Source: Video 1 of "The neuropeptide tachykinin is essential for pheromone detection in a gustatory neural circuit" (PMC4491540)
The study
The authors ask how male Drosophila melanogaster sense CH503, a low-volatility pheromone that males transfer to females during mating and that was already known to inhibit courtship by other males. They use behavioural tests, genetic manipulation and calcium imaging.

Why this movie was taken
It is part of the direct measurement of activity in foreleg cells labelled by Gr68a-Gal4 (Gr68a is a gustatory receptor). These cells express the calcium sensor GCaMP5, brighter when calcium rises. A live adult male, 14-28 days old, was fixed to a coverslip; the view is cell bodies in tarsal segment T3 (the related figure panel says T2). By the methods, four 0.5 µm slices were taken every 0.8 s on a spinning disk confocal, for 120 frames (about 96 s): three before and 117 after CH503 (500 ng) was added in liquid to the leg. Single panel; the false colours appear to show fluorescence intensity, but no colour key, clock or scale bar is given.

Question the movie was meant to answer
Does the calcium signal in these cells change after CH503 is added, and if so, where, when and for how long?

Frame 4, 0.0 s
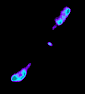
The cells here lie inside a male's foreleg tarsus and carry GCaMP5 under Gr68a-Gal4, and they have probably just met CH503. The file opens with three dark frames followed by 117 that show cells, matching the stated three before and 117 after addition. This is therefore probably the first frame after CH503, not a resting baseline. Even resting GCaMP is invisible in the dark frames, so the display probably subtracts or cuts off the pre-addition level. If so, both cells already stand above it. A gain within 0.8 s is fast for an oily molecule diffusing into a bristle, so a push from the added liquid, a focus jump or blank opening frames must be considered.

Earlier work found this driver in taste neurons of male foreleg bristles, but also in mechanosensory neurons elsewhere in the body (PMC2531232), so touch could be a stimulus too. A typical taste neuron sends a dendrite to the bristle pore and an axon to the central nervous system. This suits CH503, which is too involatile to act well at a distance and would be met when a male taps a mated female.

Two bodies each extend a thin process, whether dendrite or axon cannot be told. The elongated upper body has bright ends and may be two abutting cells. The lower one is brightest at its far end and along one edge around a dimmer patch, probably the nucleus, from which GCaMP is usually largely excluded. The small spot between them may be a neurite crossing the imaged slices.

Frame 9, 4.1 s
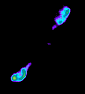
The labelled cells are probably accumulating calcium in the first seconds after CH503, but not in step. The lower cell's GCaMP5 signal gains about a quarter by 1.7 s, holds roughly steady, then rises further by 4.1 s, most at its far end and along the bright rim. The upper body stays near its first level through 3.3 s and brightens by about a third in a single step at 4.1 s, most in its far half. Its apparent widening probably reflects dim cytoplasm becoming visible, not swelling.

If the first visible frame is the first after addition, both rises follow it, and the lower cell needs no spontaneous activity to explain its earlier start. Different distances for CH503 to travel through bristle pores could stagger the cells, as could different receptor levels. The liquid's mechanical push or a moving leg would also act in these first seconds.

The small spot between them fades over the same time. Loss of calcium there or a slight focus shift could explain this, so a sustained rise is needed to establish a response in any of these structures.

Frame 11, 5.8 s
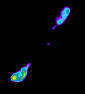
The two labelled bodies now diverge: the lower cell probably keeps gaining calcium, while the upper one falls back. GCaMP5 in the lower cell climbs at each time point, most at its far end and along the bright rim, so its soma signal is nearly twice that of the first visible frame. The dim patch, probably the nucleus, brightens too, perhaps from cytoplasm above and below it. Several seconds of gradual rise would fit calcium entry outpacing its removal, as expected if CH503 is driving sustained depolarization, though a response to the liquid itself could look the same.

The upper body's far half dims by 5.0 s while its near end and process brighten slightly, then all are dimmer by 5.8 s, close to their first level. The step at 4.1 s has therefore not lasted. A short calcium transient cleared by pumps could do this, as could a small focus shift. Opposite trends argue against a shared change in illumination or bleaching, though a tilting leg could still contribute.

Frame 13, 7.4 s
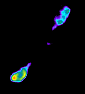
Calcium is now probably rising in both labelled bodies, about 7 s after CH503 was probably added, though still not in step. The upper body recovers first: by 6.6 s GCaMP5 brightens at both ends and in its process, and by 7.4 s the gain holds and reaches the middle. Unlike the 4.1 s step, which favoured the far half, this rise involves the whole body and neurite, as expected if depolarization opens calcium channels across the cell. It could be one cell or two abutting cells responding together.

The lower cell gains little at 6.6 s, then steps up by 7.4 s at its far end, along the rim and in the probable nucleus. This stepwise gain could reflect bursts of firing that add calcium faster than pumps remove it.

A rise in both bodies after addition fits a CH503 response, but it also weakens the earlier argument from opposite trends, because a focus shift could now brighten both. The small spot between them only flickers.

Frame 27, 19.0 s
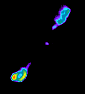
Calcium probably levels off in both bodies: the lower cell reaches a plateau, and the upper body holds a smaller gain beneath its flicker. In the lower cell, GCaMP5 at the far end climbs to its highest level around 13-17 s and slips by 19.0 s, with the rim still bright. A plateau like this could mean that calcium removal has caught up with entry, or that firing is adapting.

The lower cell's gain is now more local: the probable nucleus and surrounding cytoplasm dim by 19.0 s, and the process has been dimmer since about 13 s. Calcium may be concentrated at one pole, perhaps near stores or entry channels, but a slight focus shift toward the cell's mid-plane would also make the nucleus stand out.

The upper body's far half brightens at 9.1 s and falls back by 11.6 s, and its process brightens and fades separately. Yet the body as a whole stays roughly one and a half times as bright as in the first 3 s, so the rise at 7.4 s has held. That fits weaker continuing calcium entry, though a lasting focus change after addition could also do it. The small spot gains modestly, too little to establish a neurite response.

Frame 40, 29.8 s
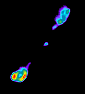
The lower cell keeps its raised calcium and extends it, so the plateau I proposed at 19.0 s was at most a pause. GCaMP5 along the rim climbs by 24.0 s and stays high, matching the far end, which remains strong and is slightly broader by 29.8 s. Calcium high on both sides of the dim, probable nucleus weakens my idea of a signal restricted to one pole. GCaMP5 loses its signal within seconds once calcium falls, so about 30 s after addition entry is probably still balancing or exceeding removal. Continued CH503 drive, with this oily molecule reaching the dendrite slowly, would fit, but so would ongoing spontaneous activity or slow focus drift.

The upper body also keeps its smaller gain and adds to it. Its far half dips at 22.3 s and recovers, and its near end strengthens slightly from 26.5 s, so slow calcium accumulation may be going on in both bodies. The small spot holds a higher level from 24.0 s, its first lasting gain, perhaps calcium in a neurite. But it now lies several tenths of a spot-length or more from where it began while the somata hardly shift, so a different piece of neurite may be in view.

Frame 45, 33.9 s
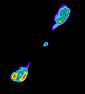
The upper body probably undergoes two quick calcium rises, the second being its strongest whole-body signal so far, while the lower cell holds its raised level. In the upper body, GCaMP5 brightens through the middle, far half and process at 32.3 s, falls back in the far half and process at 33.1 s, then climbs higher in all of them by 33.9 s. Soma and neurite gaining together would fit bursts of firing that open calcium channels across the cell, or across two abutting cells. Yet a fall within 0.8 s is fast for calcium clearance from a soma, so tissue movement through the thin imaged volume may contribute.

The lower cell's far end dips slightly and recovers while its rim stays high, which argues against a change in illumination, though not local tilt. The small spot's core strengthens modestly, supporting a lasting gain there. About 34 s after CH503, one high frame cannot show how long this peak lasts, but it sits on an upper-body level that was already raised.

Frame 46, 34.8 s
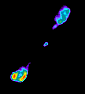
The upper body's latest peak does not last: its calcium signal falls back within one 0.8 s step, about 35 s after CH503 was probably added. GCaMP5 dims through the far half, along the flank and in the process, and less at the near end, which stays the brightest part. A short burst of firing followed by calcium removal could produce this. The thin process, with much membrane for its volume, would be expected to clear calcium quickly, but the broad far half dims just as promptly, so a slight tilt or focus shift remains at least as likely. The small spot also shrinks, which fits movement shared by these neighbouring structures.

The lower cell barely changes: its far end and rim stay high around the dim, probable nucleus. The upper body, even after this fall, remains well above its level in the first 3 s. Both bodies are thus elevated, the lower one by more, and the upper one carries brief peaks on top.

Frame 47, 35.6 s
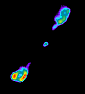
The upper body's calcium signal recovers within one 0.8 s step, about 36 s after CH503 was probably added. GCaMP5 brightens most in the process and at the near end, and also along the adjoining flank, while the far half gains less. Renewed firing could load the near soma and neurite together. However, soma and process have now risen and fallen at every time point since 32.3 s. Related GCaMPs lose calcium at about 1-5 per second (PMC5138832), so the sensor could follow part of this, but calcium usually clears from a soma more slowly. Slight tissue movement through the thin imaged volume therefore probably explains much of the flicker, making the separate firing bursts I proposed at 33.9 s less convincing. The near end dimmed least and now stands out, so a slower calcium gain there is possible but needs to persist.

The lower cell keeps its far end and rim high, with small gains in rim and process. It hardly follows the upper body's swings, so any movement is local to the upper structures, including the small spot, which broadens again. Beneath the flicker, both bodies stay elevated.

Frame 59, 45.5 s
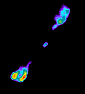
Both bodies probably hold raised calcium about 36-46 s after CH503 was added, and the upper one is at its highest average level so far. In the upper body, GCaMP5 swings from step to step, high at 37.2, 39.7 and 42.2 s, lower at 43.0-43.9 s, up at 44.7 s and down again at 45.5 s. These swings bracket a level nearly twice that of the first 3 s. The near end remains the brightest part and keeps its level without building further. Calcium entry that roughly matches removal would fit this, with tissue movement adding the flicker; a slow focus change could also hold the signal high. At its low points the far half shows a small dim centre, perhaps a nucleus, which would suit two abutting cells.

The lower cell's far end slips from 43.0 s, while its brightest rim gains slightly before easing at 45.5 s. Bleaching alone should dim both, so local calcium decline or slight tilt is more likely. The small spot also stays bright, so a neurite may share the sustained rise.

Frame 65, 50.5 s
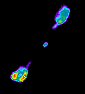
The upper body probably gains calcium from 48.8 s, about 49-51 s after CH503 was added, on top of a level that was already raised. Its GCaMP5 is lowest at 47.2 s, then builds over successive time points through the far half, middle and outer flank. A gradual rise fits calcium entry outpacing removal better than single-step flicker does. Yet the process brightens at 47.2-48.0 s while the soma is low, and dims at 50.5 s while the soma is high. The far half's dim centre, probably a nucleus, also fills in, as expected if the imaged slices shift toward overlying cytoplasm. Movement may therefore account for much of this gain.

The lower cell's far end recovers part of its earlier slip and its rim stays very high, just touching the top of the display range in one place, so little is hidden there. Its prolonged elevation argues against bleaching as the dominant trend.

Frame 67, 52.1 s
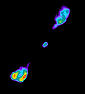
The upper body's latest gain does not last: about 51 s after CH503 was added, its far half loses signal within one 0.8 s step and stays low at the next. GCaMP5 there dims around a centre that stands out again, probably a nucleus, while the near end slips less and the process holds. If firing stopped, pumps would lower calcium, but a drop confined mainly to one half, after a build-up over several time points, fits less well with one cell falling silent. Either the far half is a second, abutting cell with its own activity, or tissue has shifted through the thin imaged volume; these frames cannot decide.

The lower cell stays elevated, with small losses at its far end and rim by 52.1 s. Its probable nucleus fills slightly at 51.3 s, as the upper centre clears, so a uniform focus shift alone does not explain both; local tilt still could. The small spot keeps its raised signal, strongest at 52.1 s.

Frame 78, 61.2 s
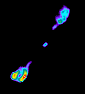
The lower cell keeps its calcium high a minute after CH503 was added, while the upper body probably begins to lose its raised level. In the lower cell, GCaMP5 touches the top of the display range on the rim at 57.1 s and is nearly as high by 61.2 s, although the far end slips slightly. Its process is bright at 57.1 s, faint at 58.8 and 60.4 s, and bright again at 61.2 s. A neurite could carry brief calcium pulses, but such full reversals more likely mean that it moves in and out of the imaged slices. The probable nucleus clears from 57.9 s, also consistent with a small shift toward the cell's mid-plane.

In the upper body, the near end and process are bright at 55.4 s and the process peaks at 57.1 s. From 57.9 s the far half, middle and near end all fall, losing about a quarter by 61.2 s, and the small spot weakens with them. A fall over several seconds through the whole body would fit calcium removal overtaking entry, as would slow tilt.

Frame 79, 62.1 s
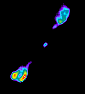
The upper body probably gains calcium again within one 0.8 s step, about 62 s after CH503 was added, reversing most of the loss I described at 61.2 s. GCaMP5 brightens at the near end, through the middle and in the far half, where the gain surrounds a small dimmer centre, probably a nucleus. A burst of firing that opens calcium channels could load the soma, or two abutting cells, this quickly, since GCaMP5 rises faster than it decays. Yet the process gains nothing and looks slightly shorter, so soma and neurite do not rise together here. A slight shift bringing more soma and less neurite into the imaged slices would also fit, and this body has reversed similar steps before.

The lower cell holds its far end and rim high, while its process dims and its probable nucleus fills slightly. That reversal again points to movement of the process through the imaged slices.

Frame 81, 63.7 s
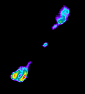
The upper body's latest gain does not last: its signal falls back within one 0.8 s step, about 63 s after CH503 was added, and falls further at the next. GCaMP5 dims most in the far half, middle and outer flank, while the near end slips less. The process does the opposite, brightening as the soma dims and remaining longer than at 62.1 s. This mirrors the previous step, so a slight shift through the thin imaged volume now explains the 62.1 s gain better than the firing burst I suggested. The dim zone between far half and near end widens, which could be a nucleus or the border between two abutting cells.

Even at this low point the upper body is brighter than in the first 3 s, so it still keeps part of its rise. The lower cell stays elevated by much more, with small losses at its far end and rim, and its probable nucleus clears again by 63.7 s.

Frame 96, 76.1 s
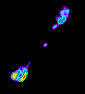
The upper body probably loses calcium gradually, about 65-76 s after CH503 was added, while the lower cell stays elevated. In the upper body, GCaMP5 holds a middling level until 67.9 s, flickering, and is clearly lower from 70.3 s. By 76.1 s the far half has lost about a third and is reduced to two brighter patches around a dim centre, probably a nucleus, while the near end loses less. A fall over several seconds fits calcium removal outpacing entry better than the single-step drops do. But the process brightens at 69.5 s and 72.0 s, when the far half is low, so movement probably still contributes.

The small spot weakens by 67.0 s and stays low. Its raised signal thus lasted about 40 s and fades along with the upper body's, as expected if it is a neurite of that body, though shared slow drift would look the same.

The lower cell's far end eases slowly beneath its flicker and its rim only slightly. Its process is thinner by 76.1 s. Any decline is therefore small here and unequal between parts, which does not suit bleaching alone.

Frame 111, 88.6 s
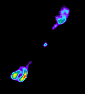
Calcium is probably declining in both bodies by about 89 s after CH503 was added, though the lower cell still holds much of its rise. Its far end is strongest at 78.6 s, dims from 80.3 s and ends about a fifth lower despite a slight recovery at 86.9 s, continuing the slow loss seen earlier. The rim loses less. Slightly weaker calcium entry would fit, with adaptation of the neuron or loss of CH503 from the dendrite as possible reasons. Bleaching or slow tilt could add to it, but neither easily explains why one pole fades more than the other, unless the tilt is local.

The upper body is brightest at 77.8 s, dips at 81.9 s and again, lower, at 86.1-87.7 s, when it is back to the level of the first 3 s. It partly recovers at 88.6 s, so the gradual loss I described at 76.1 s continues beneath the flicker. Its process mostly dims and recovers with the soma, unlike the earlier opposition. A shared fall in calcium would fit, but so would both structures leaving focus together.

The small spot brightens only at 88.6 s, too briefly to show a new neurite response.

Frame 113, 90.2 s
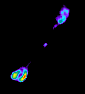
The lower cell keeps its soma calcium raised about 90 s after CH503 was added, while the thin processes of both bodies probably lose signal. GCaMP5 on the lower cell's rim and far end hardly changes over these two time points, so its slow decline takes no sudden step. Its process fades over two successive time points to a faint thread. The upper body's process holds at 89.4 s, then dims at 90.2 s along with the near end, while the far half gains briefly and slips back.

Neurites, with much membrane for their volume, can clear calcium faster than a soma, so weaker firing could show there first. But thin processes also leave the imaged slices most easily, and the lower cell's probable nucleus fills slightly as its process fades, so a small shift is at least as likely. The small spot's gain at 88.6 s is already gone by 89.4 s, so it gives no support for a sustained neurite response.

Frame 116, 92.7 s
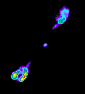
The processes of both bodies regain signal about 91-93 s after CH503 was added, so the neurite loss I described at 90.2 s was not a lasting fall in activity. In the lower cell, GCaMP5 returns first in the outer part of the process at 91.0 s, then at its base by 91.9 s, and the adjoining end of the rim gains too. Calcium spreading from neurite to soma could give this order, but with only a few time points, a process tilting back into the imaged slices is at least as likely. The far end and brightest rim barely change, so the lower cell's soma stays elevated near the end of the recording.

The upper body's process also brightens at 91.0 s while its far half dims; the far half and near end then gain by 92.7 s. The small spot strengthens from 91.9 s. Renewed firing could raise calcium in all these structures, but the opposite changes at 91.0 s again point to some movement.

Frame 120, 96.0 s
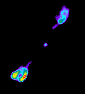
The lower cell still holds part of its calcium rise about 96 s after CH503 was added, but no longer at its full strength. Its soma signal is about twice that of the first visible frame and roughly a quarter below the best level it reached, with the far end down by about a third and the rim by less. GCaMP5 strengthens at 95.2 and 96.0 s, so the decline is not steady. But at 96.0 s the probable nucleus and surrounding cytoplasm also fill in while the process thins, so a small shift toward overlying cytoplasm probably adds to this last gain. Continued but weaker calcium entry would fit.

The upper body is back near the level of the first visible frames. Its near end and process peak briefly at 94.3 s as the small spot fades, then reverse, while the far half ends dimmer around its probable nucleus. Its earlier gain was therefore real in duration, tens of seconds, but has now reversed.

Both bodies are thus candidates for a CH503 response, the lower one larger and longer. Without a visible resting baseline or a solvent-only recording here, this movie alone cannot prove that CH503 caused either.

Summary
Gr68a-Gal4 cells in the male foreleg are probably sensory neurons. In a typical taste neuron, contact chemicals reach the dendrite through a bristle pore, depolarization admits calcium, and the axon carries spikes to the central nervous system. The movie reports only calcium in somata and short pieces of neurite. The file opens with three dark frames, matching the three stated pre-CH503 frames, so 0.0 s is probably the first frame after addition and the resting level is not shown. The lower cell's GCaMP5 edges up by 1.7 s, climbs steeply from about 4 s, more than doubles by 7.4 s and extends along its rim by 24 s. It is highest around 35-45 s and then declines slowly, to about three quarters of its peak by 96.0 s. The upper body, possibly two abutting cells, gains about half by 7-9 s, averages nearly twice its starting signal around 35-45 s, and falls back close to its start by about 87 s. The small spot between them is clearly raised from about 24 to 66 s, then fades with the upper body. Many single-step changes, especially in the thin processes, probably reflect tissue movement.

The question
Mostly yes. The signal changes in both bodies. The lower cell rises more and is still about twice its first visible level when recording stops, so its full duration is unknown. The upper body rises less, for roughly a minute beneath strong flicker, and returns near its first visible level. The small spot may be a neurite following the upper body; the thin processes show no dependable lasting response. The rises build over seconds after the probable addition, but the exact onset cannot be dated, because the pre-addition frames show no cells. The cause is also less clear: liquid could move or touch the leg, the driver is also expressed in mechanosensory neurons elsewhere in the body (PMC2531232), a slow focus change could produce a shared rise and fall, and no solvent-only recording is shown.

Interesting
1. Under the same addition, both bodies rise together over the first 10 s and peak at similar times, but one rise is larger and outlasts the other. They could differ in receptor, channel or sensor levels, access to CH503, or neuron type. The difference is clear; its cause is not. Test by co-expressing a calcium-insensitive fluorophore, marking bristle identity and comparing many legs.

2. The lower cell's calcium falls only by about a quarter in the minute after its peak. This could mean slow adaptation, persistent ligand at the dendrite, or a lasting mechanical effect of the liquid. The authors describe a companion recording of ppk23 cell bodies in the proboscis as a gradual, tonic rise and also suggest persistent stimulation, but it is not a control. I am fairly sure of the persistence, unsure of the mechanism. Test with washout, solvent alone, controlled touch, and electrical recording from the bristle.

3. Raised signal at the far end and rim flanks a dim patch that is again near its starting level at 96.0 s, and the far end declines more than the rim. Sensor exclusion from the nucleus probably explains the patch, and local tilt the unequal decline, but local calcium entry or release could add to both. Confidence is low. Test with deeper, faster stacks, a nuclear marker and a nuclear calcium sensor.

